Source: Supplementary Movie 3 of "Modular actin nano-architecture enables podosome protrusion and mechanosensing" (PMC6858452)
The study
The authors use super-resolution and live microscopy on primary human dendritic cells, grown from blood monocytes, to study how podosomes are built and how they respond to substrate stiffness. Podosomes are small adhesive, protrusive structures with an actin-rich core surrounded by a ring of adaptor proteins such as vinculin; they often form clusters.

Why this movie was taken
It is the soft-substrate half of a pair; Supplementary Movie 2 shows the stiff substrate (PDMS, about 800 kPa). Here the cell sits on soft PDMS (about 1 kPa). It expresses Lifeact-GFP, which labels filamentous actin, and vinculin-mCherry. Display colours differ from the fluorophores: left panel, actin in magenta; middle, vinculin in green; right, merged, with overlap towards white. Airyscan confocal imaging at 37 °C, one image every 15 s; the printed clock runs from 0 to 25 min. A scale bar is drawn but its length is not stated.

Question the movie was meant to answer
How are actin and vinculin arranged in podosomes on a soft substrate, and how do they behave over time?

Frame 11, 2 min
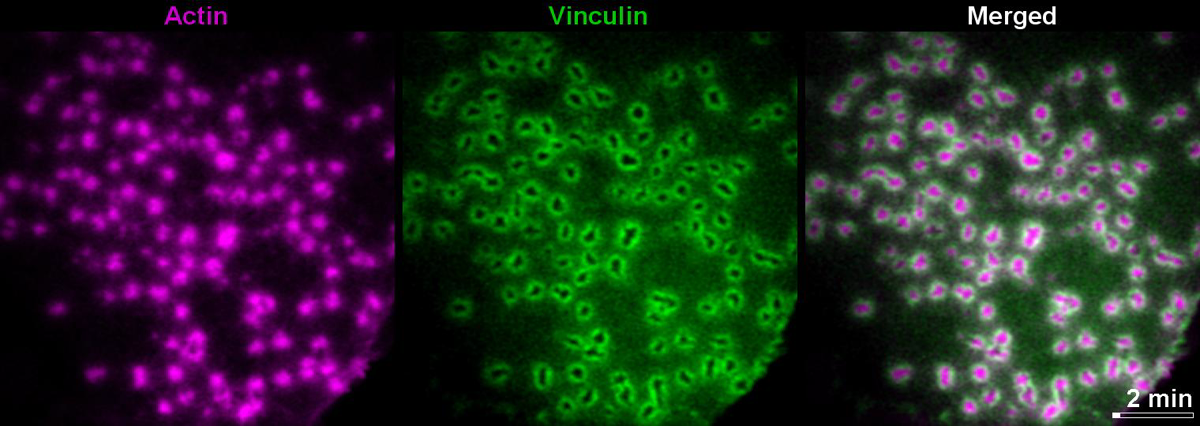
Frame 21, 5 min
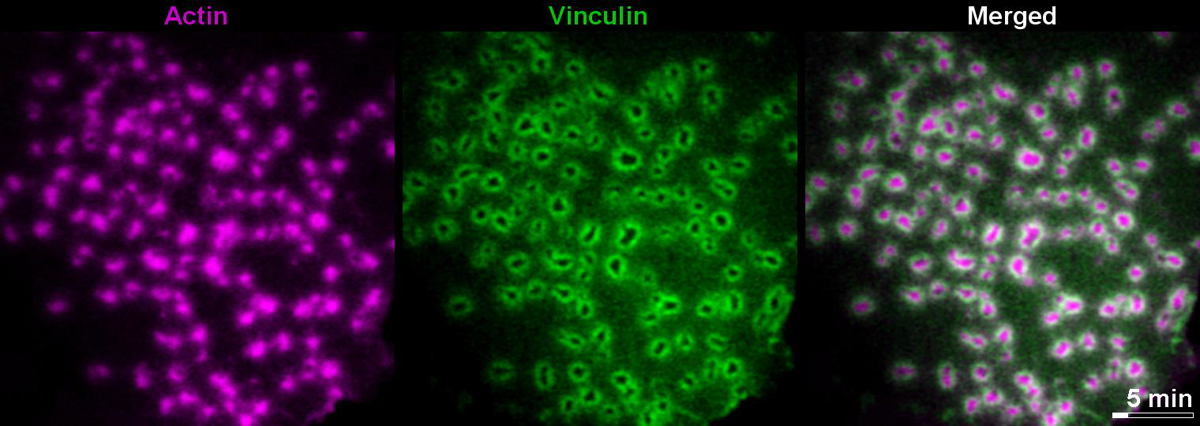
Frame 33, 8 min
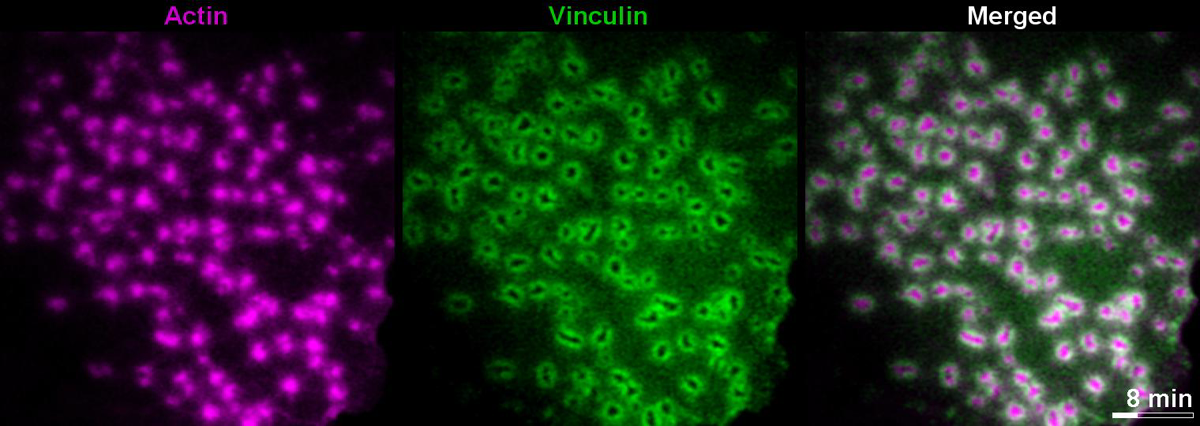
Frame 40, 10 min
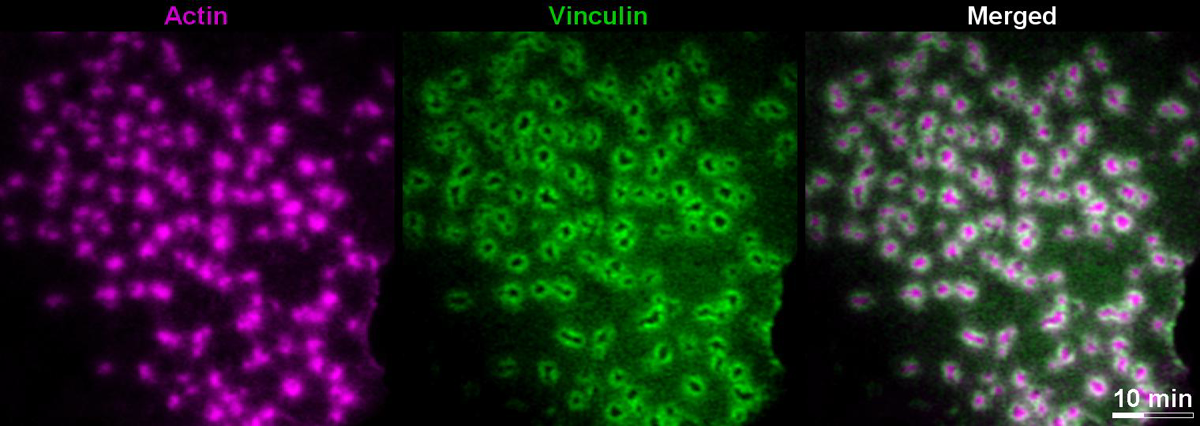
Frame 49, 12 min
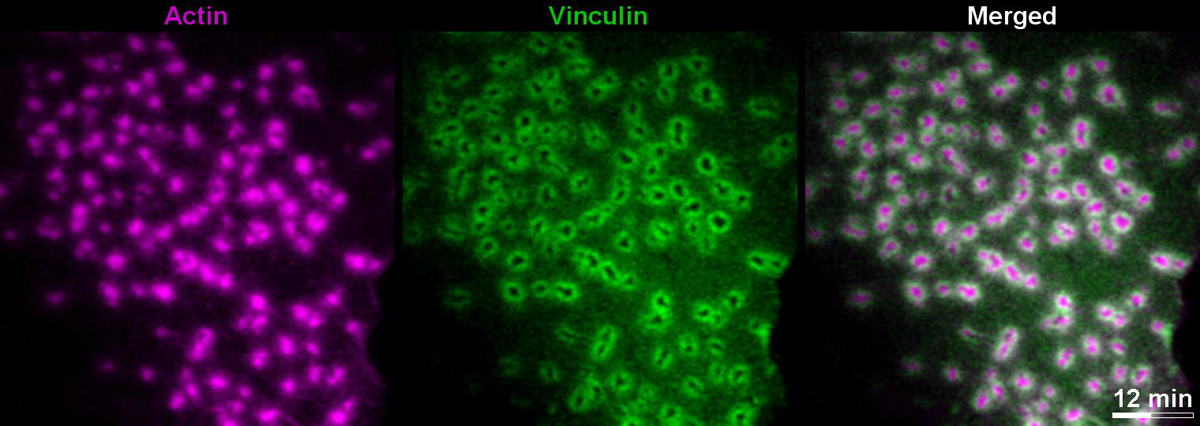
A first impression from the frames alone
Podosome cores repeatedly open into closed or C-shaped actin shells, then either refill or break into beads. Seen: many large cores lose actin signal in the centre first, leaving a shell or ring of lobes still enclosed by vinculin. Some then refill into a solid core (frames 60-66) and others fragment (frames 84-94). Established from other work: podosome cores contain a branched inner actin part surrounded by linear filaments. Inference: the shell may be a real intermediate in which the branched centre disassembles while the outer filaments survive, leaving a scaffold that can be reloaded. The shared open state with two outcomes suggests a decision point, which averaged core intensity would miss. The notes read these shapes as fission or uneven disassembly and did not consider two actin modules with separate lifetimes.

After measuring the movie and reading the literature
Some podosome cores empty from the centre first
In two filmed dendritic cells, a minority of podosome actin cores dimmed in the middle before the edge, were briefly seen as a lumpy ring inside the vinculin ring, and usually did not become solid again within the next two and a half minutes; what causes this was not tested.

First, what was not tested: the cause. The movies have no marker for branched or linear actin, no z-stack and no inhibitor. I also ran no selection-free null for centre-first loss, and there is one cell per substrate.

The ring state itself is real. At the patch border, a bright core with a vinculin-free centre lost most central actin between frames 21 and 28 (221 to 75) while its rim fell less (226 to 131), until the rim exceeded the centre in every direction. A second core did so at frames 46-57. An automatic search found 19 events here and 45 on stiff substrate. Of five soft events viewed, four were rings inside one vinculin ring and one looked like a gap, so the totals are upper estimates. Mean losses were 52% centre against 34% rim (65% against 42% on stiff), but the events were chosen for an open centre. Neighbouring actin stayed at 1.03, ruling out field-wide focus or bleaching.

Much of the first reading fails. Most dark spots are gaps, 86 of 112. Openings are about 8% of core endings on soft and 14% on stiff. The set-apart core is compound, with a vinculin bar under its actin dip. The cited refill is a division. Strictly scored refill is 2 of 19 and 9 of 45.

Some results go against my own reading. Looser scoring finds non-open frames afterwards in 16 of 56 and 44 of 83 episodes, and the mean stiff centre recovers to rim level. Opening cores have larger vinculin holes, but holes are easier to resolve in large cores, and the open fraction was flat below the largest size class. Core number nearby does not rise afterwards, and only 3 of 6 and about 4 of 19 strict shells followed a solid core.

I lean, at about even odds, to centre-first dismantling during ordinary dissolution and splitting. Rims have two or three lobes, and openings outnumber closings whichever way tracks are linked. Growth and fission of large podosomes is known in macrophages (PMC5802837); what is left as new is the ring-shaped intermediate. The two-module idea fits the rim radius at opening but not its outward shift, lobes or infrequent reloading. Local tilt remains possible.

Figures 4, 6 and 7 do not show the state. Supplementary figure pages were not viewed, so absence there is unproven. Fast z-stacks with WASP or Arp2/3 and alpha-actinin would decide.

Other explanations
1. Two actin modules with separate lifetimes (the reader's idea), about 20%, untested. For: actin rim radius at opening 6.5-7 px, about 0.4 um with pixel size inferred from vinculin diameters (Fig 6d), near the alpha-actinin ring (diameter about 0.75-0.8 um, Fig 4h). Against: the measured rim moves out to 8-9 px, is lobed, and seldom reloads.
2. Local tilt or vertical movement of the core out of the plane, about 15%, untested. For: single plane; the source attributes flows to vertical oscillations; partial recovery on stiff. Against: neighbours unchanged, present on stiff PDMS, lasting separation in named cases.
3. Gaps between neighbouring or merging podosomes, about 15% as the explanation of most of the 64 events. True of most raw dark spots (86/112), of the set-apart core and of at least one of five viewed soft events; false for the patch-border core.
4. Noise, saturation, bleaching, splicing: under 1%.
5. Decision point between two outcomes: not supported; no predictor was tested, and refill is 2/19 and 9/45 by the strict score.

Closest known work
Nearest opened: PMC5802837 (by keyword): macrophage precursor podosomes are large, dynamic, 'more prone to growth and fission', and fission, fusion and dissolution are scored. Same: large cores turn over and split. Left as new: a ring-shaped, centre-first intermediate, in DCs, on soft and stiff PDMS.
PMC6858452 (source; by keyword): same modules and movies; no order of loss found.
PMC5062568 (by keyword): DC clusters; lists splitting and merging of cores, formation and dissolution; no hollow state in passages read.
PMC9329332 (by keyword): hourglass core shape, structural.
PMC5765046 and PMC10202956: title and abstract only; rosette fission, and protrusion cycles and waves.
Nine searches gave no title or opening reporting centre-first emptying of single cores; open-access only.

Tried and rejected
Plain enclosed-dark-spot detection, about 26 per frame, mostly gaps. Strict radius test leaves 6 soft and 19 stiff tracks, probably too strict for short or C-shaped events. Looser vinculin-track episodes, 56 and 83, mixed in gaps; replaced by solid-before, closed-rim events. Tracking in a check drifts onto a lobe after opening (core (196,253) after f57) and fails on the last border core, so its later rise is not counted as refill. Field-wide focus, bleaching, saturation, splicing rejected. Soft-only effect rejected for these two cells.

